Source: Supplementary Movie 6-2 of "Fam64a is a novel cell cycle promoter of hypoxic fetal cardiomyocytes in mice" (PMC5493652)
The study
The authors isolate cells from the heart ventricles of fetal mice, culture them under low or high oxygen, and test what the protein Fam64a does in cardiomyocyte division. The cultures also contain a few non-muscle cells, mostly fibroblasts.

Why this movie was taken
To follow Fam64a in a living fibroblast over a period that includes cell division, for comparison with cardiomyocytes filmed in the same way. The cells are from embryonic day 15 hearts and were transduced with a baculovirus carrying wild-type Fam64a tagged with GFP. Green is Fam64a-GFP. This file is a single panel with the GFP channel alone; the companion file 6-1 merges it with phase contrast, so cell outlines and DNA are not marked here. The printed clock is hours:minutes, from -1:17 to 1:39; zero is the first panel of the matching figure, not a stated biological event. There are 18 frames, about 10 min apart if evenly spaced. Scale bar probably 30 µm (value given for the matching figure).

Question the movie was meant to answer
How do the amount and location of Fam64a-GFP behave over time in a fibroblast that divides?

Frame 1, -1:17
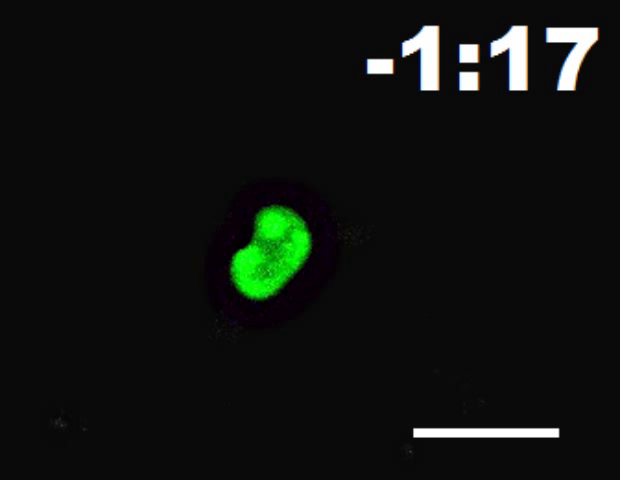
The fibroblast is holding Fam64a-GFP in what looks like an intact interphase nucleus. The signal fills a sharply bounded, kidney-shaped body about 20 µm long (if the bar is 30 µm), and the surrounding cytoplasm shows almost none. This fits nuclear import and retention, with the envelope still closed. Within the nucleus the protein is uneven, with dense patches toward the periphery and a dimmer centre. In the matching phase-contrast view the round patch in one lobe lies over a dark, nucleolus-like body, so part of the unevenness is probably nucleolar enrichment. The broader dense rim has no such body beneath it and could be chromatin-bound protein, but there is no DNA marker and the brightest areas are saturated. The notch is probably a fold or lobe of the nucleus, since both halves remain joined; it is not evidence of division.

In other cells, Fam64a (also called CATS, RCS1 or PIMREG) is a proliferation-linked nuclear protein that rises toward G2/M. It influences the metaphase-to-anaphase transition (PMC5356563), and the mitotic ubiquitin ligase APC/C targets it for degradation in each cell cycle (PMC9118685). Here the virus supplies the tagged protein, so its abundance need not follow the native gene's transcription, and a rapid fall would point toward degradation. The movie tests whether the protein disperses when the envelope opens, where it goes during division, and whether the daughters keep it. The bright nucleus would suit G2, but one frame can't fix the phase.

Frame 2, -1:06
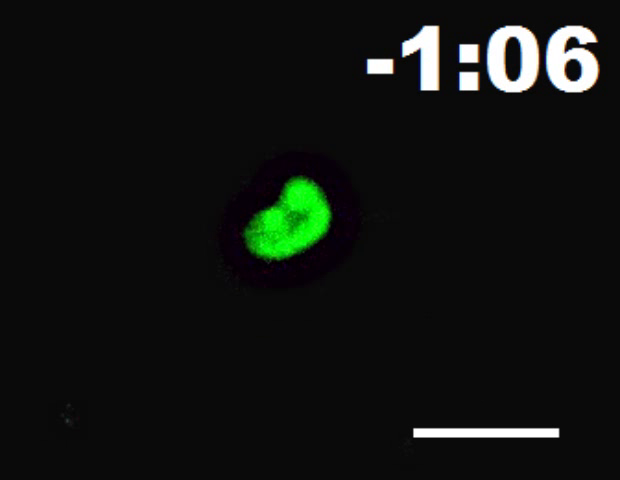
The fibroblast still keeps Fam64a-GFP inside a closed nucleus while that nucleus moves and turns. It has shifted about 8 µm (if the bar is 30 µm) in 11 minutes and rotated by roughly 15-20°. Stage drift accounts for only about 1 µm of this. In the matching phase-contrast view the cell stays spread, and a granule that lay in the notch moves only about half as far, so the nucleus is being repositioned within the cell by more than the cell itself crawls. Actin or microtubule motors could do this; nothing here tells them apart.

The notch persists as the nucleus turns, supporting a fold or lobe in a deformable nucleus. Inside, the dim zone is now a compact central patch, and the tip of one lobe has faded. The round dense patches again overlie nucleolus-like bodies, so nucleoli moving with the nucleus explain part of the new layout, though tilt through the focal plane could add to it. The sharp edge and dark cytoplasm show no envelope opening, and there is no clear overall loss of protein, although saturation could hide modest changes.

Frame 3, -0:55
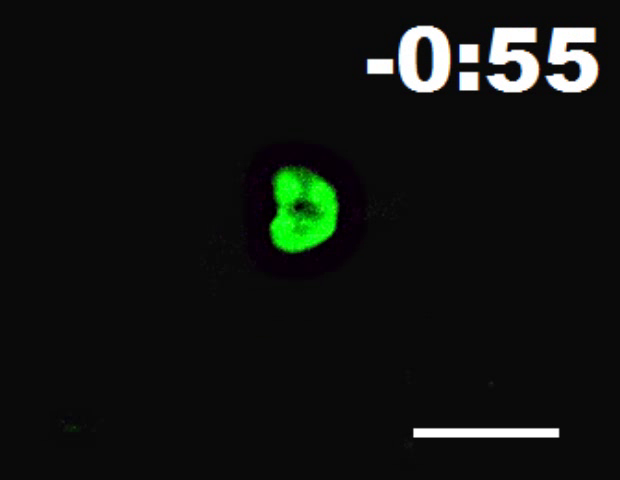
The fibroblast keeps Fam64a-GFP inside a closed nucleus, which has now turned back the other way. Its notch has swung by about 40-45° against the direction of the previous step, while its centre moved only about 4 µm, half as far as before. Rotation now outpaces travel, which favours torque on the nucleus, probably from dynein on microtubules or from actin, over simple crawling; the reversal suggests opposing pulls rather than one steady drive. The outline is shorter and broader but its area has barely changed, and the cell is still fully spread in the matching phase-contrast view. Reshaping or tilt of the nucleus is therefore likelier than premitotic rounding.

Inside, Fam64a-GFP has become more uneven: the central gap now holds a nearly black spot, and a dim band runs from it to the nuclear edge. The nucleolus-like bodies lie under dense patches rather than under this spot, so it is not a nucleolus that excludes the protein. It could be cytoplasm in a deep envelope fold beside the notch. Early chromatin condensation could also open such gaps, but no separate chromosomes are visible. The sharp border and dark surroundings argue against envelope breakdown or wholesale degradation.

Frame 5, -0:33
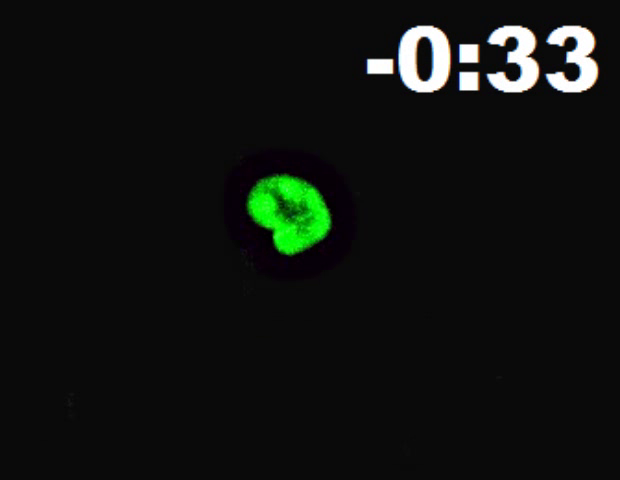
The fibroblast is still in a closed-nucleus state, holding Fam64a-GFP inside while the nucleus turns again, by roughly 40-50° in the same sense as the last step. Most of that turn came in the second half of these 22 minutes, and the centre shifted only about 3 µm. The cell therefore seems to apply torque in bursts, though the motor remains unknown.

The notch, the rounded lobe beside it and the dim internal band turn together. Two round dense patches also keep their place over nucleolus-like bodies visible in the matching phase-contrast view. Fam64a-GFP is therefore probably following a lasting arrangement of nucleoli, chromatin and envelope folds rather than flowing freely into new patches. The nearly black spot has softened into a broader dim zone, which suits a shifting fold or focal plane.

The notch is sharper, but the nucleus has not compacted further and the cell remains spread, so there is no sign yet of premitotic rounding. Smooth borders, dark cytoplasm and undiminished signal show no envelope opening, chromosome individualization or marked Fam64a loss.

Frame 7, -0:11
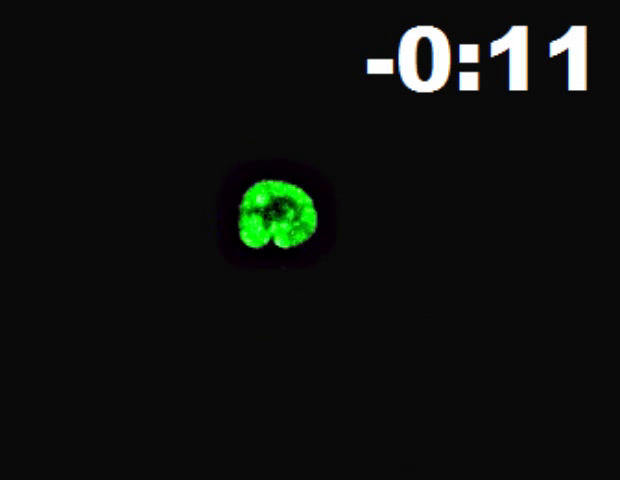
The fibroblast's nucleus may now be starting prophase, with Fam64a-GFP still confined inside it. The protein has changed from smooth, broad patches to fine clumps, and the nuclear border is slightly scalloped. Sharper focus alone probably doesn't explain this, because the nucleus was already crisply focused mid-interval while its rim stayed smooth. Of the two nucleolus-like bodies seen in phase contrast at -0:33, only one is still distinct; nucleoli come apart in prophase, so this fits, though focus could hide one. If Fam64a is on chromatin, early condensation could be pulling it into clumps, but there is no DNA marker and no separate chromosomes are visible.

The nucleus first stretched and opened its notch, then shortened into a rounder form with the lobes drawn together, ending about 5-8% smaller in area. That is too little to claim premitotic rounding, since tilt remains possible and the cell is still fully spread. It also turned another 35-45° or so, with little net travel. The central dim zone split around a bright bridge and then rejoined, so its internal layout is less fixed than I suggested.

The dark cytoplasm shows that the envelope still retains Fam64a, with no clear loss of protein.

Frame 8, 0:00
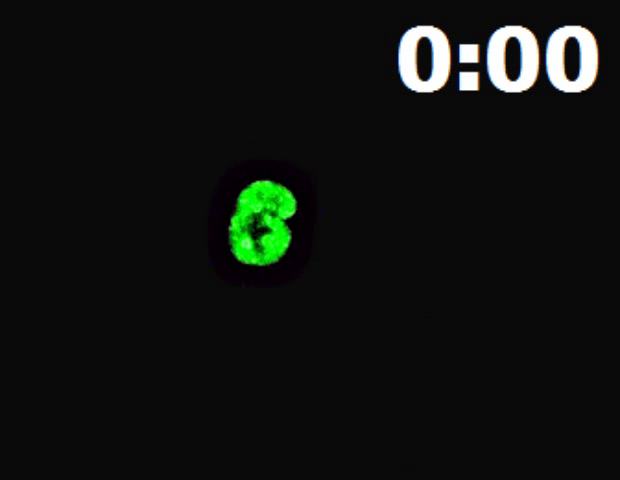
The fibroblast is spinning its closed nucleus faster than before, about 90° in 11 minutes, with Fam64a-GFP still held inside. The notch, a bright focus and the dim arm from the central gap all turn by about that much together, while the centre moves only around 4 µm. They are therefore riding on a lasting nuclear framework, so my last note overstated how loosely the interior is arranged. In other cells, dynein on the nuclear envelope turns nuclei along microtubules and its recruitment rises in late G2. That could drive this spin, but nothing here identifies the motor.

The nucleus has lengthened again and gained a shallow waist opposite the notch, so rounding is not steady. The waist probably reflects bending or a fold, not division, because both lobes stay continuous. Fam64a's fine clumps persist, consistent with early prophase, but no chromosomes have separated out. The crisp border, dark cytoplasm and sustained brightness show no envelope breakdown or obvious Fam64a destruction.

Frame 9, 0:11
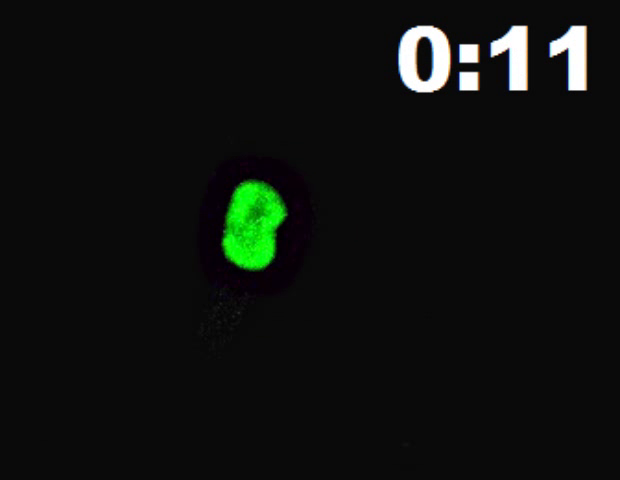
The fibroblast is probably in prophase, with nearly all of its Fam64a-GFP still inside a bounded nucleus. In the matching phase-contrast view the nucleus has turned mottled, with many small dark bodies where there were a few nucleoli, as condensing chromosomes would look. Fam64a-GFP itself has lost its fine clumps and almost black gap, becoming smoother with one diffuse dim zone. It may be leaving chromatin and spreading through the nucleoplasm, but the softer edge suggests the nucleus has also left focus.

A faint, grainy streak extends beyond one end of the nucleus and follows a cell process. It does not show the envelope loosening: similar faint grain lay in the processes between -1:17 and -0:55, so it is better read as weak cytoplasmic signal near the detection limit. The distinct nuclear boundary rules out full envelope breakdown.

The cell is still spread with long processes. The notch is shallower but faces nearly the same way, turned by only about 16°, and the centre moved only about 2 µm, so the fast spin has apparently paused. There is no obvious Fam64a loss.

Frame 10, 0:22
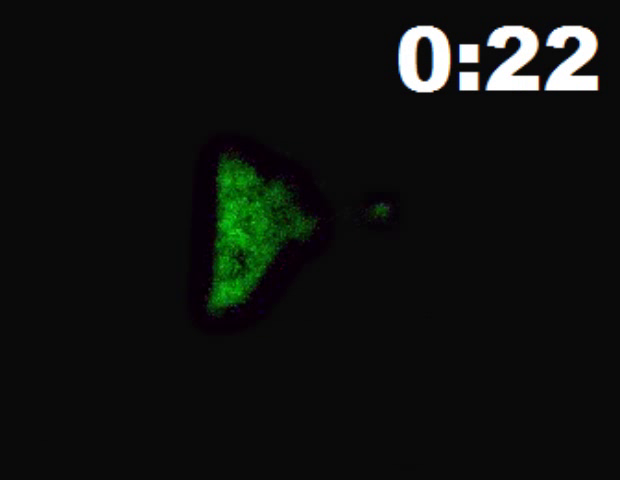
The fibroblast has almost certainly broken down its nuclear envelope and entered prometaphase, letting Fam64a-GFP flood the cytoplasm within these 11 minutes. The kidney-shaped nucleus is gone, and the protein now fills a roughly triangular cell body about 33 µm long, with about twice the nucleus's projected area. A local rupture would probably have left some nuclear outline, and the matching phase-contrast view shows none. The mottled nucleus at 0:11 was therefore probably in late prophase.

Dilution into the larger volume explains at least part of the dimming. Partial degradation is possible, but the earlier saturation prevents a fair comparison. The patchy protein outlines no bright chromosomes, so most of it seems not to be bound to them. The irregular dark gap lies at a refractile granule, so it is more likely a vesicle than condensed chromosomes excluding the protein.

The pointed corners show the cell is still attached rather than fully rounded. The separate faint spot is cytoplasm near the end of a thin process that still joins the cell.

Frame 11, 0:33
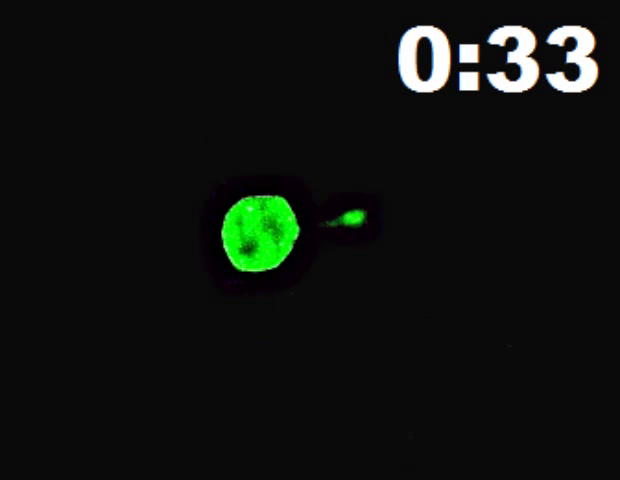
The fibroblast has rounded up for mitosis, pulling its corners in within 11 minutes. The triangular cell body is now nearly circular, about 17 µm across, with roughly 40% less projected area. In other cells, cortical actomyosin tension, osmotic swelling and loss of focal adhesions drive this rounding, which gives the spindle room. A re-formed nucleus is unlikely, since Fam64a-GFP also fills a bulb on a tapering strand beside the cell. This is probably cytoplasm in the thin process seen earlier; the bulb now lies about 6 µm closer, consistent with retraction.

Fam64a-GFP has brightened strongly, probably because the thicker cell puts more protein in the light path, though focus may contribute. This makes the partial degradation I allowed at 0:22 less likely, although saturation prevents measuring the total. Several dim patches probably mark condensed chromosomes excluding the protein, but vesicles remain possible. They form no single bar, so prometaphase fits better than an aligned metaphase plate seen edge-on.

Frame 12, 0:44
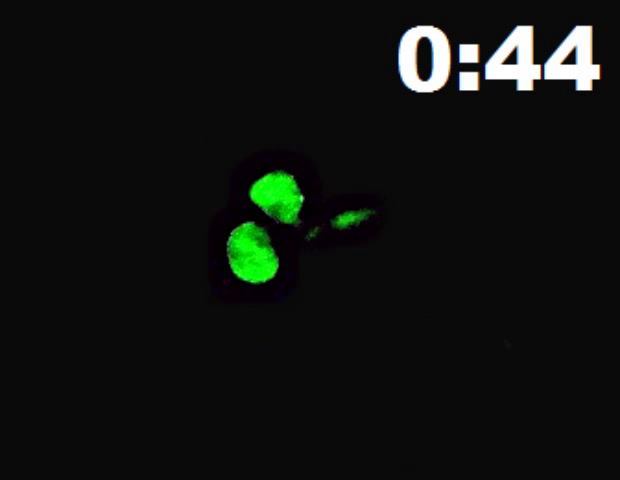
The fibroblast has divided its cytoplasm, so anaphase onset and most of cytokinesis both fell within these 11 minutes. The round cell is now two bodies, about 12 and 13 µm long, separated by a dark cleft. Their combined projected area roughly matches the mother's, and both are rounded cells in the matching phase-contrast view, so these are whole daughters rather than re-formed nuclei. In other cells, a RhoA-driven actomyosin ring makes this furrow between the separated chromosome sets. A thin intercellular bridge could persist undetected.

Both daughters inherit abundant Fam64a-GFP, so it was not largely destroyed before cleavage. The dim zones inside them do not clearly match the small dark bodies that are probably their chromosomes, so exclusion from chromatin is no longer evident. The thin process is dimmer, but it has also stretched, so this could reflect thinning or focus as easily as the start of degradation. Its bulb came no closer, which weakens the retraction I proposed at 0:33. The nearer daughter's pointed tip faces a fragment of that process, but no strand visibly joins the process to either daughter, so it may have been left behind.

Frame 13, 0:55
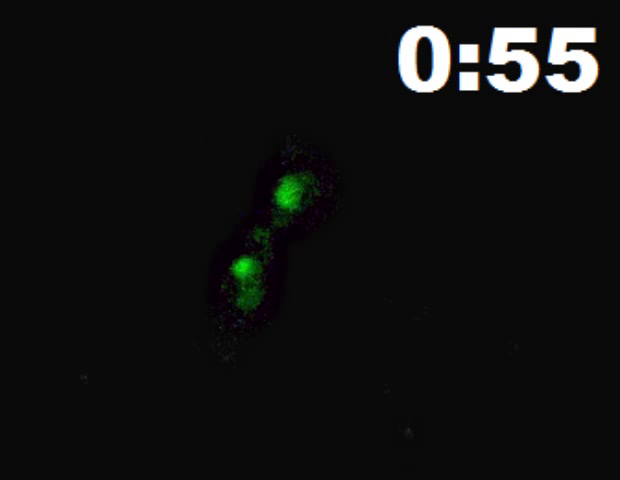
The daughters are rapidly clearing Fam64a-GFP as they leave mitosis. Within 11 minutes the total signal has fallen by about three quarters: most of each cell has gone from saturated to a dim, grainy residue, while small cores remain bright. Saturation hid the starting level, so the fall may be larger. Both daughters are already flattening and spreading in the matching phase-contrast view, and thinner cells or defocus would dim them too, but probably not this steeply in both at once, while faint background specks remain visible. In other cells, APC/C targets Fam64a for degradation in each cell cycle (PMC9118685), and that is the likeliest cause. The side process no longer shows as a separate strand; the nearer daughter has spread toward the place where it lay, so the process could have been taken up as well as emptied of Fam64a.

Each daughter keeps one brighter body, about 6-7 µm across. One lies over a nucleus-like oval, so it could be a re-forming nucleus holding the remainder; the other lies over a thick, refractile part of its cell and may be thicker cytoplasm. The bodies lie about 17 µm apart, so the daughters are separating, and faint Fam64a spans the narrow neck that still joins them.

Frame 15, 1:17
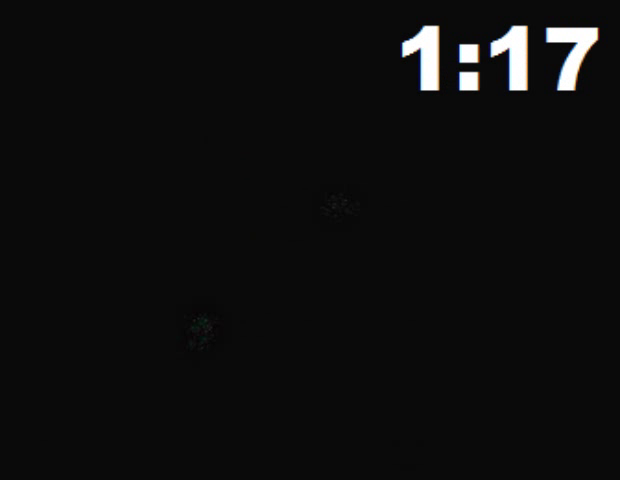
The daughters have now cleared almost all their Fam64a-GFP, and the cytoplasm emptied before the nuclei did. Midway, each daughter held a single compact body about 7 µm across, already dimmer than before, in dark cytoplasm with no signal between the cells. In the matching phase-contrast view each body lies inside a re-formed nucleus, so the nuclei are importing or retaining the last protein. Each has since faded to a barely detectable grain, still at the nucleus.

Continued proteolysis is the likeliest cause. In other cells, APC/C with its Cdh1 activator stays active into G1. Bleaching fits poorly, because the signal stayed strong through the long premitotic period. The background specks have also faded, however, so focus or compression may exaggerate the final drop.

The residues moved from about 17 to 23 and then 37 µm apart, and both cells put out broad lamellae, so the daughters are migrating away as they respread. A thin strand still joined them midway in phase contrast and is no longer visible, so the bridge has probably been cut or become too fine to see.

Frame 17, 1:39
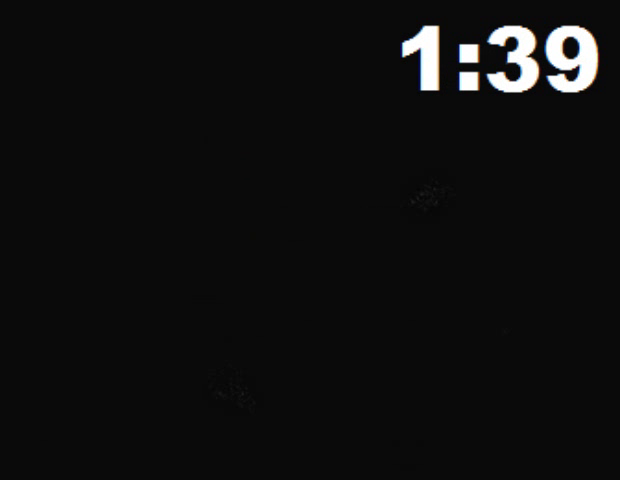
The daughters stay nearly empty of Fam64a-GFP as they spread apart, so clearance has lasted most of an hour since division was first seen, with no sustained recovery. One daughter's residue briefly looked brighter before fading again. Focus or compression near the detection limit explains that better than new synthesis, and it means the almost complete loss I described at 1:17 was probably overstated for that cell. Neither daughter rebuilds the bright nuclear pool the mother held. Continued APC/C-Cdh1 activity in G1 could keep destroying the virus-supplied protein, but proteolysis isn't shown directly.

The residues, which lie at the nuclei in the matching phase-contrast view, moved from about 37 to 54 and then 57 µm apart. Both kept travelling 5-8 µm in the second half, partly in the same direction, while neighbouring cells shifted less than 1 µm, so this is migration rather than spindle-driven separation or stage drift.

Across the movie, Fam64a is abundant in the interphase nucleus, disperses at envelope breakdown, passes to both daughters, and is then rapidly lost.

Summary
The fibroblast keeps virus-supplied Fam64a-GFP in its nucleus until mitosis mixes nuclear and cytoplasmic contents, then rapidly removes it as division ends. From -1:17 to 0:11 the protein fills a closed, notched nucleus, partly over nucleolus-like bodies. That nucleus turns in bursts, first one way and then the other, about 90° in the 11 minutes before 0:00. Prophase probably began between -0:11 and 0:11, when the nucleoli faded and the nucleus turned mottled in the matching phase-contrast view, but without a DNA marker that stays uncertain. By 0:22 the envelope has almost certainly broken down, because Fam64a-GFP fills the whole cell. The cell is round at 0:33, with dim patches that are probably condensed chromosomes. By 0:44 it has cleaved into two daughters, both rich in Fam64a-GFP. By 0:55 about three quarters of the signal is gone, leaving small bright cores. A compact residue in the re-formed nuclei fades to near the detection limit by 1:17 and, apart from a brief flicker in one daughter, stays there to the last frame at 1:50, while the daughters migrate about 57 µm apart. In other cells APC/C targets Fam64a for degradation in each cycle (PMC9118685); that is the likeliest cause here, though not shown directly.

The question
The movie answers this clearly in outline, partly in detail. Fam64a-GFP stays abundant and nuclear before mitosis (-1:17 to 0:11), disperses through the cell (0:22 and 0:33), enters both daughters (0:44), falls steeply by 0:55, and remains scarce to the end. In the paper's matching cardiomyocyte (Movie 4) the signal drops as the nucleus disperses and stays low, with only traces left when the cell begins to cleave, so the fibroblast keeps the protein until later in division. The sustained premitotic signal and abrupt shared drop argue against bleaching. Saturation hides the true starting amount and any modest earlier loss; focus, cell spreading and compression obscure the final level. Without a DNA marker, chromosome binding and exact mitotic stages remain inferred. This is one cell with tagged, virus-supplied protein, so it cannot establish native expression or why the protein disappears.

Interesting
1. Fam64a-GFP survives cleavage, then collapses within 11 minutes, later than in the filmed cardiomyocyte. This could mean its destruction depends on late APC/C-Cdh1 in fibroblasts, or that excess protein delays clearance. I am confident of the order, unsure of the cause. Film at one-minute intervals with a cyclin B reporter, Cdh1 depletion, proteasome inhibition and degron-mutant Fam64a, in both cell types at matched dose.

2. The daughters' cytoplasm empties before their nuclei. Reimport may shelter Fam64a, or its proteolysis may be slower there. I am fairly confident of the location at 1:06, where each residue lies within a phase-contrast nucleus, and unsure of it at 0:55. Add histone and envelope markers, then compare import-blocked protein.

3. The nucleus spins before envelope breakdown, carrying its internal pattern with it. Dynein recruited to the envelope in late G2 (PMC2850381) could help position centrosomes. I am confident of the rotation and of its early reversal, but its link to mitosis is a guess, since turning began over an hour earlier. Label centrosomes, inhibit dynein or disrupt LINC complexes, and compare non-dividing and untransduced fibroblasts.

